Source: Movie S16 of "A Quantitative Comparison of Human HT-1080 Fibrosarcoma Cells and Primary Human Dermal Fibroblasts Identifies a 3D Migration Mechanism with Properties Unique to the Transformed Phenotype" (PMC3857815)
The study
The authors compare the shape, adhesion and migration of a human tumour cell line (HT-1080 fibrosarcoma) and primary human dermal fibroblasts (hDFs), using adhesive surfaces in 2D and a synthetic hydrogel in 3D.

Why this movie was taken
It records a dividing hDF, for comparison with movies of dividing tumour cells in the same kind of gel. The primary, untransformed hDF is embedded in "synthetic ECM", a poly(ethylene glycol) gel with crosslinks that cells can cut with matrix metalloproteinases and with RGD adhesion peptide (shear modulus 220 Pa, 1000 µM CRGDS). No inhibitor is mentioned for this movie. It is a single greyscale panel that looks like transmitted light; no fluorescent marker is described. Frames are 15 min apart, 37 frames, with a printed clock (h:min) running from 00:00 to 09:00. The bar at top right is 25 µm. The printed label reads "Dividing hDF Synthetic ECM".

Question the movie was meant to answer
How do the shape and movement of a primary fibroblast and its daughter cells change around division in a 3D matrix?

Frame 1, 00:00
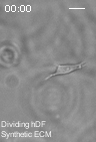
The dermal fibroblast is still in its spread, spindle-shaped interphase form, probably anchored to the gel at both ends. It stretches roughly 65 µm, with one long tapering process, a short forked process at the opposite end, and a body about 15 µm across where small granules, perhaps nucleoli or vesicles, can be made out. Nothing yet suggests mitotic rounding.

In this matrix the cell should hold on through integrins that bind the RGD peptide. Fibroblasts generally keep such a shape by actomyosin tension pulling against those adhesions, with microtubules supporting the long processes. The PEG mesh is too fine for a cell body to slip through, so advance should require matrix metalloproteinases to cut the crosslinks, probably leaving a cell-shaped channel; in a companion movie, tumour cells in this gel barely move when those enzymes are inhibited. The gel is soft at 220 Pa, so it may also yield as the cell pulls.

Division tests this arrangement: a fibroblast normally loosens adhesions, rounds up by cortical tension and osmotic pressure, splits, and the daughters must re-spread. The movie asks whether they rebuild the mother's polarised shape, and how they move afterwards. A rounded object nearby is probably another cell, unspread or out of focus; one still frame cannot show whether the fibroblast is migrating.

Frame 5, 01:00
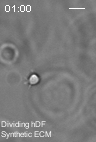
The fibroblast has given up its spread form and contracted into a compact sphere about 16 µm across, either the start of mitotic rounding or an ordinary release of its rear; no chromosomes or furrow can be seen to decide. For the first half hour it did the opposite: the body slimmed and the forked end lengthened until one prong reached the edge of the recorded field, stretching the cell to about 80 µm or more. By 00:45 the long processes had gone and the body was a short oval; by 01:00 it was round and highly refractile, as thicker cells are.

The collapse was one-sided. The body moved roughly 55 µm toward its single-process end, about 35 µm of it between 00:30 and 00:45, while neighbouring objects barely shifted. The forked end probably released first, letting actomyosin tension, perhaps aided by gel recoil, haul the cell forward; a migrating dermal fibroblast in a companion movie of this gel pulls in a long tail just as abruptly. The body ended about 15 µm beyond the process tip seen earlier, so it probably had anchors farther ahead, out of focus, or pushed out a new front. The short spikes at 01:00 point mostly that way, so they are more likely front anchors than retraction fibres. In other cells, Cdk1 takes apart focal adhesions at mitotic entry while RhoA–myosin stiffens the cortex and osmotic pressure rounds the cell (PMC7423972).

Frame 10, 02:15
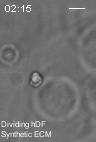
The fibroblast briefly put out processes again after 01:00, so that sphere may have been a transient contraction after rear release rather than stable mitotic rounding. A process does not by itself rule out mitosis, since tumour cells in 3D collagen often stay elongated throughout it (PMC4872764). By 01:30 the cell was a teardrop about 30 µm long, with a tapered process at one end and a thin fibre near the other, showing that it could still extend along, or stay tethered to, the matrix.

By 01:45 these were largely withdrawn, and at 02:00 the body was smooth, compact and about 20 µm across, a better candidate for mitotic rounding. Its outline is wider than at 01:00, which could reflect mitotic swelling, though a change in tilt or focus could also widen it.

At 02:15 a curved boundary splits the cell into two overlapping lobes. This is most likely cytokinesis, with a RhoA-driven actomyosin ring pinching a cell whose division axis is tilted in depth; a tumour cell dividing in the same gel goes from smooth sphere to overlapping lobes in just this way. A large bleb remains possible, since no chromosomes are visible. The cell has barely moved, so any division is happening within the pocket it already occupies.

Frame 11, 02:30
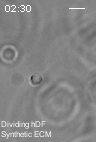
The fibroblast has probably just divided, with two rounded daughters pressed together or stacked in depth, and neither has begun to re-spread. The two-lobed profile, about 24 µm long at 02:15, has become a single, nearly circular outline about 19 µm across, with no furrow or second cell visible beside it. That does not rule out cytokinesis: a tumour cell dividing in the same gel also looks almost single ten minutes after its two lobes first appear, then shows them again.

The main alternative is that the lobe was a bleb, pushed out by pressure where membrane came away from the cortex and then pulled back as actomyosin reassembled beneath it; in that case the cell may still be in mitosis. The focus has shifted, since neighbouring objects changed contrast too, so the darker interior says nothing about chromosomes.

The rounded body has stayed in place without processes, so it is probably exerting little directed traction on the RGD-bearing gel. Two separating bodies would settle the question.

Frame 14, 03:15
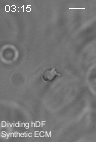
The rounded fibroblast, probably two daughters still held together, has resumed protruding and is moving as one unit. A short spike appeared on one side at 02:45 while the body stayed put. By 03:00 it had stretched toward that side into an oval about 27 µm long, and by 03:15 it had advanced about 20 µm, with two short prongs at the front. Neighbouring objects held their positions, so this is not gel drift.

The prongs are probably actin-based protrusions gripping RGD through integrins, with myosin drawing the rounded rear forward. Twenty micrometres in half an hour seems fast for freshly cutting a path with metalloproteinases, so the moving body may be reusing a channel the mother opened while spread, or being pulled by a surviving tether.

No gap crosses the outline, but from 03:00 a bright front portion can be told apart from a greyer, dark-rimmed rear. Two joined daughters at slightly different depths would look like this, and so could one polarised cell. No sister was left behind in view, so if division has happened the daughters are travelling together.

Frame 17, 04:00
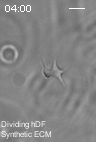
The fibroblast is re-spreading, and it now looks more like two daughter cells side by side than one cell. At 03:30 the compact body opened into two lobes, each with a short process on the same side. By 04:00 these are a small rounded part with one thin process and a star-shaped part with several, their centres about 17 µm apart and still touching. This supports the reading of 02:15 as cytokinesis, with the daughters overlapping until now. One branched cell remains possible, as no complete gap or nuclei can be seen.

The star-shaped part spans about 45 µm. Its newest arm, roughly 17 µm long, sharpened only at 04:00, but a faint haze preceded it, so some of this gain may be focus. Rac- and Cdc42-driven actin assembly probably extends the arms while integrins grip RGD. Because they pull in different directions, the bodies hardly travel: adhesion is being rebuilt before a migration axis is chosen.

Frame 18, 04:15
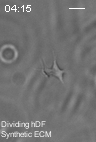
Both parts of the re-spreading fibroblast are probing the gel with very fine extensions while their bodies stay in place. The star-shaped part now carries a hair-thin thread about 13 µm beyond its former upper tip, stretching it to roughly 53 µm, while its opposite arm looks about 4 µm shorter. The smaller part has a new fine thread, about 12 µm long, pointing away from its partner, and its rounded base has become angular, as if pulled between attachment points.

Such threads are probably filopodia-like, built from bundled actin and thin enough to enter the gel before metalloproteinases have opened room for a body. Integrins binding RGD could then turn some into anchors for myosin to pull on. A slight focus shift may have revealed threads already present.

Narrow strands still join the two parts. They could be an intercellular bridge between daughters, simple contacts or one cell's own cytoplasm, so division remains likely but unproven.

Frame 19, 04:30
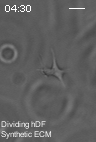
The star-shaped part is turning its exploratory thread into a working process and becoming more elongated. The thread seen at 04:15 is now a continuous tapered arm reaching about 4 µm further, and the opposite arm has lengthened by about 7 µm, so the tip-to-tip span has grown from about 53 to 64 µm. Its middle has narrowed but barely moved, as expected if the two arms pull against each other. Integrin–RGD anchors probably held the thread while actin, and perhaps microtubules, filled it. The lower arm's gain means its apparent shortening at 04:15 was brief or due to focus.

The smaller part keeps a fine sideways thread, but its other process is fainter, through withdrawal or a slight focus change. The zone between the parts now looks like a broad, continuous strip with a smooth concave edge. At this resolution tightly apposed daughters and one cell's shared cytoplasm would look alike, and a tumour cell dividing in the same gel also keeps a continuous outline well after its furrow appears, so the strip says little against division.

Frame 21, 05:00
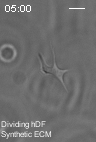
Both parts of the fibroblast are now building larger arms, roughly parallel to each other, while their bodies stay nearly still. The star-shaped part lengthened steadily at both ends, from about 64 to 83 µm in 30 minutes, and kept a short side arm. Opposed traction on integrin–RGD anchors would explain growth without travel. Slender tips probably advance faster than metalloproteinases can clear space for the body, although old channels may help.

The smaller part lost its sideways thread by 04:45, while its faint other process became a solid arm about 23 µm long. One anchor probably failed or was abandoned as cytoplasm and cytoskeleton filled the other. The fading at 04:30 was therefore not lasting withdrawal.

A continuous concave edge links the two parallel arms, with no gap. Closely apposed daughters pulled into a shared outline by tension, perhaps at slightly different depths, would give this edge, and it cannot exclude one branched cell. Each part now has its own long arm and its own response to losing a thread, which fits two cells acting separately while still joined.

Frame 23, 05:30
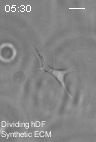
The star-shaped part is breaking its stalemate: it has given up its upper arm and shifted toward the arms that remain. That arm shortened by about 8 µm by 05:15 and was gone by 05:30 except for a faint thread, probably a retraction fibre still bound to RGD. Meanwhile the lower arm advanced about 13 µm, the side arm lengthened by about 11 µm and looks forked, and the body moved roughly 8 µm their way and broadened. Loss of one integrin anchor would let myosin pull the body toward the others, with cytoplasm from the lost arm perhaps refilling it. A focus change may hide some of the arm, but not explain the body's shift.

The smaller part extends the opposite way, its thinning arm about 13 µm longer. A narrow strip crossed by a faint boundary now joins the two parts. That boundary and the opposed pulling make two daughters likelier than one branched cell, though they are still attached or touching.

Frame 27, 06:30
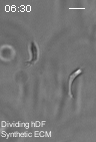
The fibroblast is now clearly two daughter cells, which parted abruptly and are each rebuilding an elongated shape. They were still joined at 05:45, though the star-shaped daughter had already lost much of its lower arm and kept its forked side arm. By 06:00 a gap of roughly 50 µm lay between them. Both had jumped away from the break: the star-shaped daughter's body by about 16 µm toward its side arm, the other by gathering its bulk along the outer arm it already had. Such speed suggests recoil, with myosin pulling each cell toward its outer RGD anchors until the link gave way. Migrating daughters can break the bridge by traction in cultured human fibroblasts (PMC5823655), but here the link could equally have been cut at abscission or been a simple adhesive contact.

Afterwards separation slowed. One daughter thinned into a bent spindle about 50 µm long, perhaps following old channels, with its bulk in the end that had led the recoil; the other stayed thicker and shorter, and by 06:15 put out a fine hook from its rear whose tip then stayed put. Their opposite contrast suggests different depths. Two similar-sized cells arising from a rounded mother fit division at 02:15.

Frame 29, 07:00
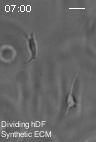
Both daughters are migrating apart, with their bodies going from roughly 80 to 105 µm apart, and the bent-spindle daughter has done so by reversing. Its bulk had sat in the end that led the recoil from its sister. By 06:45 that thick end had thinned to a tail still reaching the old position, while fine processes sprouted at the opposite end. By 07:00 a compact body, probably holding the nucleus, lay nearly 50 µm from the former thick end, with one forward process and one side process, and the tail tip had withdrawn about 15 µm. The leading edge of the body advanced only about 15 µm, so much of this is cytoplasm flowing through space the spindle already occupied. Myosin probably drew it toward new integrin–RGD anchors, with metalloproteinases needed only ahead.

The thicker daughter moved more slowly. Its front extended about 11 µm by 06:45 and then forked, its body followed by a similar distance, and its hooked rear thinned. Both now show the mother's fibroblast pattern of branched front and tapered tail.

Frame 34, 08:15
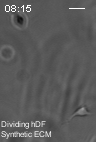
Both daughters keep migrating apart, from about 100 to 170 µm between bodies, but steer differently. The bent-spindle daughter turned. Its long tail thinned, beaded and vanished by 07:30, while its side process swelled into a wedge and then forked. The body moved about 25 µm, ending up toward that side. The process I called forward at 07:00 has instead become the new tail, drawn thin with a fine thread beyond its tip. Two fronts probably competed, and the one with stronger Rac-driven protrusion and integrin–RGD grip won.

The thicker daughter spread its front into a two-pronged fork and advanced some 27 µm in an hour, leaving a short remnant behind, probably retraction fibre. Between 08:00 and 08:15 its rear snapped forward about 30 µm and the cell became compact near its former front. Adhesion failure under myosin tension, like the mother's collapse at 00:45, fits best; a second mitosis this soon is unlikely. The bright halo may partly reflect a change in depth.

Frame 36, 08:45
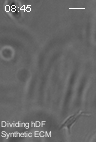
Both daughters are still migrating, but the bent-spindle daughter has reversed while its sister keeps its heading. The bent-spindle cell poured its bulk back along its former tail: by 08:30 the wedge had narrowed and a new downward process branched near the old tail, and by 08:45 the body lay about 23 µm back, with a forked front and the old wedge reduced to a thin, bent tail. Its leading tip barely passes where the tail already reached, so the body probably used existing space and integrin–RGD anchors, needing little new metalloproteinase cutting. Rac and myosin activity probably swapped ends. My 08:15 verdict that the wedge had won was therefore premature; that polarity lasted under an hour.

The thicker daughter put out a process ahead by 08:30, and its body followed roughly 20 µm by 08:45, although the clock partly hides it. That renewed advance supports rear release at 08:15, not mitosis. The bodies are now about 195 µm apart.

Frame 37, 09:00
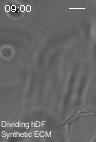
The bent-spindle daughter is holding its position while shifting weight among its ends, so the reversal seen at 08:45 has neither continued nor been undone. Its thin, bent tail has become a sturdier arm at least 5 µm longer, now at the edge of the recorded field, while one prong of the forked front has shortened by a similar amount and the other has stretched into a longer, fainter thread. End-to-end length and body position hardly change, so cytoplasm is probably moving between ends that still hold RGD through integrins. The tail could be competing to become a front again, but a single 15-minute step, with some change in focus, cannot show a new polarity.

The thicker daughter has lost the tail visible at 08:45 and looks compact inside a round halo. Rear release under myosin tension probably repeated the 08:15 pattern, though a change in depth could also round it, and the clock and field edge hide part of the cell.

The bodies remain roughly 190 µm apart. In this movie the daughters regained the mother's elongated, branched form, then moved by repeated extension, release and contraction, with unstable direction in at least one.

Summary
A dermal fibroblast in this gel probably grips RGD through integrins, pulls with actomyosin, and cuts crosslinks with metalloproteinases where its body needs room. The mother began as a branched spindle about 65 µm long (00:00), stretched to about 80 µm or more, then released one end and collapsed some 55 µm forward (00:45–01:00). After briefly re-extending, it became a smooth sphere about 20 µm across (02:00). The two lobes at 02:15 were most likely cytokinesis: no chromosomes are visible and the outline looked single again from 02:30 to 03:15, but a tumour cell dividing in the same gel shows the same overlapping lobes, then a nearly single outline, then two joined cells.

From 03:30 two parts re-spread with slender arms, and by 05:00 one spanned about 83 µm while the bodies stayed nearly still, as expected when opposed anchors balance. The daughters were joined at 05:45 and separated by a gap of about 50 µm at 06:00, both recoiling outward. They then migrated apart by extension, rear release and contraction, reaching about 190 µm between bodies by 09:00. One repeatedly changed polarity; the other kept its heading and ended compact.

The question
The movie answers this in large part. The fibroblast goes from a spread spindle (00:00) to a compact, process-free body (02:00–02:30), then its daughters regain slender, branched shapes (03:30–05:00) and migrate as separate elongated cells (06:00–09:00). Around division the body mostly stays in place, apart from the 00:45 collapse and a shift of about 20 µm by 03:15; sustained travel comes only after the daughters part. The shape cycle and later separation are clear. The moment of division is inferred, because 02:15 shows neither chromosomes nor a lasting furrow. This is one division, seen in one plane, so it cannot establish what is typical or how fibroblasts and tumour cells differ.

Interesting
1. The daughters seem to stay joined for about three and a half hours (02:15 to 05:45), then part within 15 minutes; the tumour cell in the companion movie parted just as abruptly after about two. In cultured human fibroblasts, traction by migrating daughters can break the bridge without ESCRT complexes after adhesion has been withheld, more slowly on a soft matrix (PMC5823655). I am confident of the abrupt parting, but not of the link's nature. Label tubulin, membrane and a midbody marker, image in 3D, and inhibit myosin or ESCRT-III.

2. One daughter repeatedly swaps front and rear (06:30–08:45), moving its bulk back into space its own processes had occupied. Existing channels may make reversal cheap. The reversals are clear; channel reuse is a guess. Image fluorescent gel and a cleavage reporter, then add a metalloproteinase inhibitor after channels form: reversals should persist while new paths stall.

3. The mother collapses, re-extends and rounds again before the probable division. Anchors may fail in stages before mitosis, or the first collapse may be ordinary rear release, which a migrating fibroblast in a companion movie also shows. The sequence is clear, but its link to mitosis is uncertain. Combine a histone or cell-cycle reporter with labelled paxillin, and compare how often non-dividing cells collapse.

